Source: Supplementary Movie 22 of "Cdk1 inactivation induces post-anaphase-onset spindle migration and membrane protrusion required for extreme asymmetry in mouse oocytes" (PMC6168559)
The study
The authors film live mouse oocytes, isolated from 3-4-week-old B6CBAF1 females and freed of surrounding cells, during the first meiotic division, and use drugs to test how the cell-cycle kinase Cdk1, F-actin and the spindle contribute to that division.

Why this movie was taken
One oocyte received flavopiridol, a Cdk1 inhibitor (5 µM), at 4 h after germinal vesicle breakdown, when Cdk1 activity is normally high and a bipolar spindle has formed. The drug was pipetted in during imaging, which can nudge the oocyte slightly. Grey/white is F-actin (UtrCH-mCherry probe, single plane); green is the spindle (microtubules, most likely SiR-Tubulin; maximum projection). Single panel, confocal, one frame every 5 min. The printed clock is hours:minutes relative to drug addition, from -00:30 to 00:55. No scale is visible in the frames supplied.

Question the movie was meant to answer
Does inhibiting Cdk1 at this stage change F-actin in the oocyte, and if so, when and where?

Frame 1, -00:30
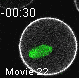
This mouse oocyte is held in meiosis I by high Cdk1 activity, with its microtubules built into a compact, bipolar, barrel-shaped spindle. The spindle already lies off-centre, one pole closer to the cortex than the other, although a projected spindle over a single actin plane makes its true distance from the cortex uncertain. From other work, mouse oocytes lack centrioles and assemble this spindle from many microtubule-organising centres, and a cytoplasmic actin network nucleated by formin-2 and Spire helps carry it to the cortex. Anaphase normally begins when APC/C destroys cyclin B and securin: Cdk1 activity falls, separase frees the homologous chromosomes, and actomyosin at the nearby cortex pinches off a small polar body.

Here UtrCH marks a thin, fairly even cortical shell around a round cell and a faint, grainy meshwork through the cytoplasm. No cortical region is bulging or furrowing, so the oocyte has not started dividing; chromosomes are unlabelled, so their alignment cannot be judged. This is the pre-drug baseline. Flavopiridol will force Cdk1 activity down early, testing whether that drop alone is enough to reorganise F-actin, at the cortex, in the cytoplasm or around the spindle. Flavopiridol also inhibits other CDKs, including Cdk9, so any response will not be strictly Cdk1-specific.

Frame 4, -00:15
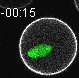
The oocyte holds its meiosis I state over these 15 minutes, as expected while Cdk1 activity stays high and no drug is present. The spindle remains one compact barrel with the same tilt, and its microtubules neither lengthen into an anaphase array nor lose their bipolar order. Its leading pole may sit very slightly nearer the cortex, which would fit the slow actin-dependent migration known from other work, but the shift is too small to separate from drift or a slight rotation of the projected spindle.

UtrCH still reports a thin cortical F-actin shell all round the cell, including beside the nearer pole, and a faint cytoplasmic mesh with no lasting enrichment. So imaging alone is not triggering a cortical response, and proximity of the spindle at this distance has not visibly produced an actin cap. This steadiness makes a useful baseline for any change after flavopiridol.

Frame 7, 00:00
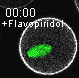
The oocyte reaches the moment of flavopiridol addition still in its high-Cdk1, meiosis I state. The spindle keeps its compact bipolar form and tilt, with its leading pole only marginally closer to the cortex, still within the range of drift. UtrCH still reports a continuous thin cortical F-actin shell and a faint cytoplasmic mesh, with no cap, bulge or furrow. Half an hour of stability makes a spontaneous response already under way at drug addition unlikely.

No drug effect is visible yet, nor would one be expected. Flavopiridol must first enter the cell and occupy Cdk1's ATP site, and then phosphatases must strip phosphates from Cdk1 substrates, so the delay before any actin change will reflect all these steps. Unlike normal anaphase, this blocks kinase activity directly, without first requiring APC/C to destroy cyclin B and securin. An early actin response would therefore point to loss of CDK activity rather than to completed chromosome segregation.

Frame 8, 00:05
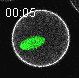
Five minutes into flavopiridol, the oocyte is beginning to respond, in its F-actin and slightly in its spindle, so CDK activity has probably already fallen enough for phosphatases to start reversing some of its phosphorylation. Cytoplasmic UtrCH signal rises about a fifth above its steady pre-drug level, and the cortical shell dims by roughly a tenth all round. The shell dims without becoming visibly narrower, and the oocyte keeps its radius, so a different actin plane is an unlikely explanation. Filaments may be assembling in the cytoplasm, but probe freed from a weakening cortex would brighten it too.

The spindle is still one compact barrel, perhaps 5% longer than before the drug, which is only just outside its earlier range. The whole cell has been carried sideways with its spindle, as expected from pipetting. Relative to the cortex, the leading pole sits at nearly the same distance, about 15% of the cell's diameter, with the same tilt, so it has not yet clearly migrated. The spindle shows no actin enrichment, and the cortex shows no cap or furrow.

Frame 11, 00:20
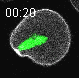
Between 10 and 20 minutes into flavopiridol, the oocyte starts a premature division, with spindle and F-actin changing together. By 00:10 cytoplasmic UtrCH is about two thirds above its pre-drug level and the cortical shell is dimmer and patchier all round. In the same five minutes the spindle lengthens to about 15% beyond its starting size and its leading pole halves its distance to the cortex. In normal oocytes cytoplasmic F-actin also rises sharply at anaphase onset and is thought to propel the spindle (PMC7341875), so this looks like that step brought forward; probe released from the cortex could add to the brightening.

By 00:15 the cortex beside the pole flattens and regains UtrCH signal, while the pole stands farther from the membrane again, perhaps because the cell changes shape or tilts. By 00:20 that stretch carries a thick F-actin cap facing the pole, with an indentation on one side and a flattened flank on the other, suggesting that a broad, polar-body-like protrusion is forming. The spindle is now about a quarter longer than at the start and slightly narrower.

The cap assembles against a cortex that is still losing actin elsewhere, so CDK loss probably permits remodelling everywhere while chromatin or spindle signals place it, perhaps through Ran–Cdc42–Arp2/3. Chromosomes are unlabelled; in another oocyte of this study given the drug at this stage they did not separate, so spindle lengthening need not mean true anaphase.

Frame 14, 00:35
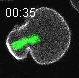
The oocyte is now in cytokinesis, with its cortex pushing out a large polar-body-like lobe while a furrow cuts in around the spindle's middle. The indentation beside the cap deepens throughout, reaching the middle of the spindle in projection by 00:35 with F-actin at its tip. The opposite flank only flattens at first, then turns concave and gains ragged UtrCH signal. This lopsided start probably reflects the tilted spindle lying nearer one flank; in human cells, placing the RhoA activator Ect2 on one side of the membrane is enough to furrow that side alone (PMC5177604).

The cap spreads along the lobe's outer cortex, while the far cortex stays dim. The spindle stops lengthening but moves outward with the advancing cortex, keeping a nearly constant gap to it, and narrows where the furrow approaches. It may be forming a midzone, or the furrow may simply be squeezing a spindle whose chromosomes have not separated. Probably, CDK loss lets Ect2 reach the membrane and drive RhoA and myosin contraction, while pressure or cytoplasmic actin pushes the spindle into the lobe.

The lobe looks larger than a normal polar body. In other work, furrows that cut in before the spindle has moved far enough outward cleave off large polar bodies (PMC7341875), which may apply here. Abscission has not occurred.

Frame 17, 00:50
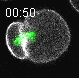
The oocyte's furrow closes down onto the middle of the spindle, almost partitioning the cell into a large polar-body-like lobe and the oocyte. The lagging flank catches up first: by 00:40 it folds inward, and UtrCH-marked cortex runs from both sides to the spindle. By 00:45 F-actin forms a bright focus where the microtubules are pinched, and by 00:50 it fills much of the spindle's middle and the adjoining boundary. This fits a contracting actomyosin ring gathering filaments as it closes, though overlapping membranes and a projected spindle could exaggerate the overlap.

The microtubule array shortens and dims, its inner end splaying from 00:40, probably as the ring compacts it and polar microtubules disassemble; overlying actin hides part of it. Its outer pole also draws back from the lobe's cortex. The first cap stays bright until 00:45 and begins to dim by 00:50, while F-actin spreads more evenly around the lobe. The oocyte's far cortex grows fainter, so actin is now concentrated at the lobe and division site.

Between 00:45 and 00:50 the lobe narrows against the oocyte and loses about a sixth of its area in this plane. It may be pressed by the unlabelled zona, tilting out of the plane, or returning cytoplasm through a connection that is still open. Microtubules still span the boundary, so abscission is not shown.

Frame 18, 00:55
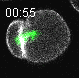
The oocyte builds its F-actin into a nearly continuous partition between the polar-body-like lobe and the rest of the cell. The curved fold on the lagging flank straightens and brightens with UtrCH, aligning with the denser actin already across the spindle. This probably reflects two cortices pressed together as the contractile ring closes, because a ring alone would give two tips rather than a long wall in a single plane.

The lobe's outer cortex loses much of its F-actin and becomes patchier, so the former cap now fades as the partition peaks. The lobe keeps narrowing, and in this plane its area is about a quarter below its size ten minutes earlier. The leading spindle pole again lies farther from the lobe's cortex, so more of the microtubule array now sits on the oocyte side, with a shorter, dimmer part in the lobe. The partition may be moving outward and returning cytoplasm and spindle to the oocyte, though tilt out of the plane would look similar. Microtubules still cross the partition, but projection hides whether they pass through an open bridge. Abscission remains unproven.

Overall, flavopiridol is followed by cortical dimming and cytoplasmic brightening alongside spindle lengthening, then a spindle-facing cap, and finally furrow actin. Within this movie, the timing supports CDK loss as the trigger, though there is no vehicle control.

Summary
High Cdk1 activity holds the mouse oocyte in meiosis I, with a bipolar spindle and an undivided cortex. From -00:30 to 00:00 this state was stable: a compact, off-centre spindle, an even cortical F-actin shell and a faint cytoplasmic mesh. Within 5 minutes of flavopiridol, cytoplasmic UtrCH rose by about a fifth and the cortical shell began to dim. By 00:10 the cytoplasm was about two thirds brighter, and the spindle had lengthened by about 15% and briefly halved its distance to the cortex. The cortex beside the leading pole flattened by 00:15 and carried a thick F-actin cap by 00:20, with an indentation beside it. By 00:35 a large lobe had pushed out, while a lopsided furrow reached the middle of the spindle. From 00:40 the lagging flank folded in and F-actin gathered across the spindle; the cap then faded and the lobe narrowed. By 00:55 an actin-rich partition nearly separated lobe from oocyte, though microtubules still crossed it. Probably, phosphatases reversed Cdk1 phosphorylation, releasing spindle and cortical regulators for a premature division. Chromosomes are unlabelled; in another oocyte of this study given the drug at this stage they stayed together and were caught in the cleavage, so this may be cytokinesis without true anaphase. Abscission was not shown.

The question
Yes, F-actin changes after flavopiridol, in three steps. The cortical shell dims and the cytoplasm brightens throughout the cell (measurable at 00:05, strong by 00:10). A cap then assembles beside the leading spindle pole (starting at 00:15, thick at 00:20) and spreads over the lobe (00:35). Finally, F-actin concentrates at the furrow and across the spindle (00:40 to 00:55). In normal oocytes cytoplasmic F-actin also surges at anaphase onset and is thought to propel the spindle (PMC7341875), so the drug seems to bring that step forward. Some of the brightening could instead be probe released from the cortex. The movie shows when and where clearly. It answers the causal question only partly: this is one oocyte without a vehicle control, and flavopiridol also inhibits other CDKs. However, the study reports that its untreated and DMSO-treated examples began anaphase and protrusion more than 7 h after germinal vesicle breakdown, about three hours later than here. The spindle begins to lengthen in the same few minutes as the first actin change, so the movie cannot say which drives the other.

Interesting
First, the furrow starts on one flank, next to the cap, and the other follows about 15 to 20 minutes later. The tilted spindle may deliver RhoA-activating signals unequally; in human cells, Ect2 placed on one side of the membrane furrows that side alone (PMC5177604). The asymmetry is clear in this plane; the cause is a guess. Three-dimensional imaging of active RhoA and myosin in oocytes with different spindle tilts would test it.

Second, the polar cap fades after 00:45 while the partition brightens, so the two may compete for actin or its nucleators. I am moderately sure of the sequence, less of competition, since tilt or separate regulation could explain it. Photoactivated actin, or Arp2/3 and formin inhibitors added at 00:35, could separate these.

Third, the lobe looks larger than a normal polar body, then loses about a quarter of its area in this plane between 00:45 and 00:55. In other work, furrowing before the spindle has moved far enough outward gives large polar bodies (PMC7341875), so spindle position when CDK activity falls may set lobe size. The later shrinkage could be cytoplasm returning to the oocyte or simply tilt. Adding drug at different migration stages and measuring lobe volumes in three dimensions, for longer, would test both.

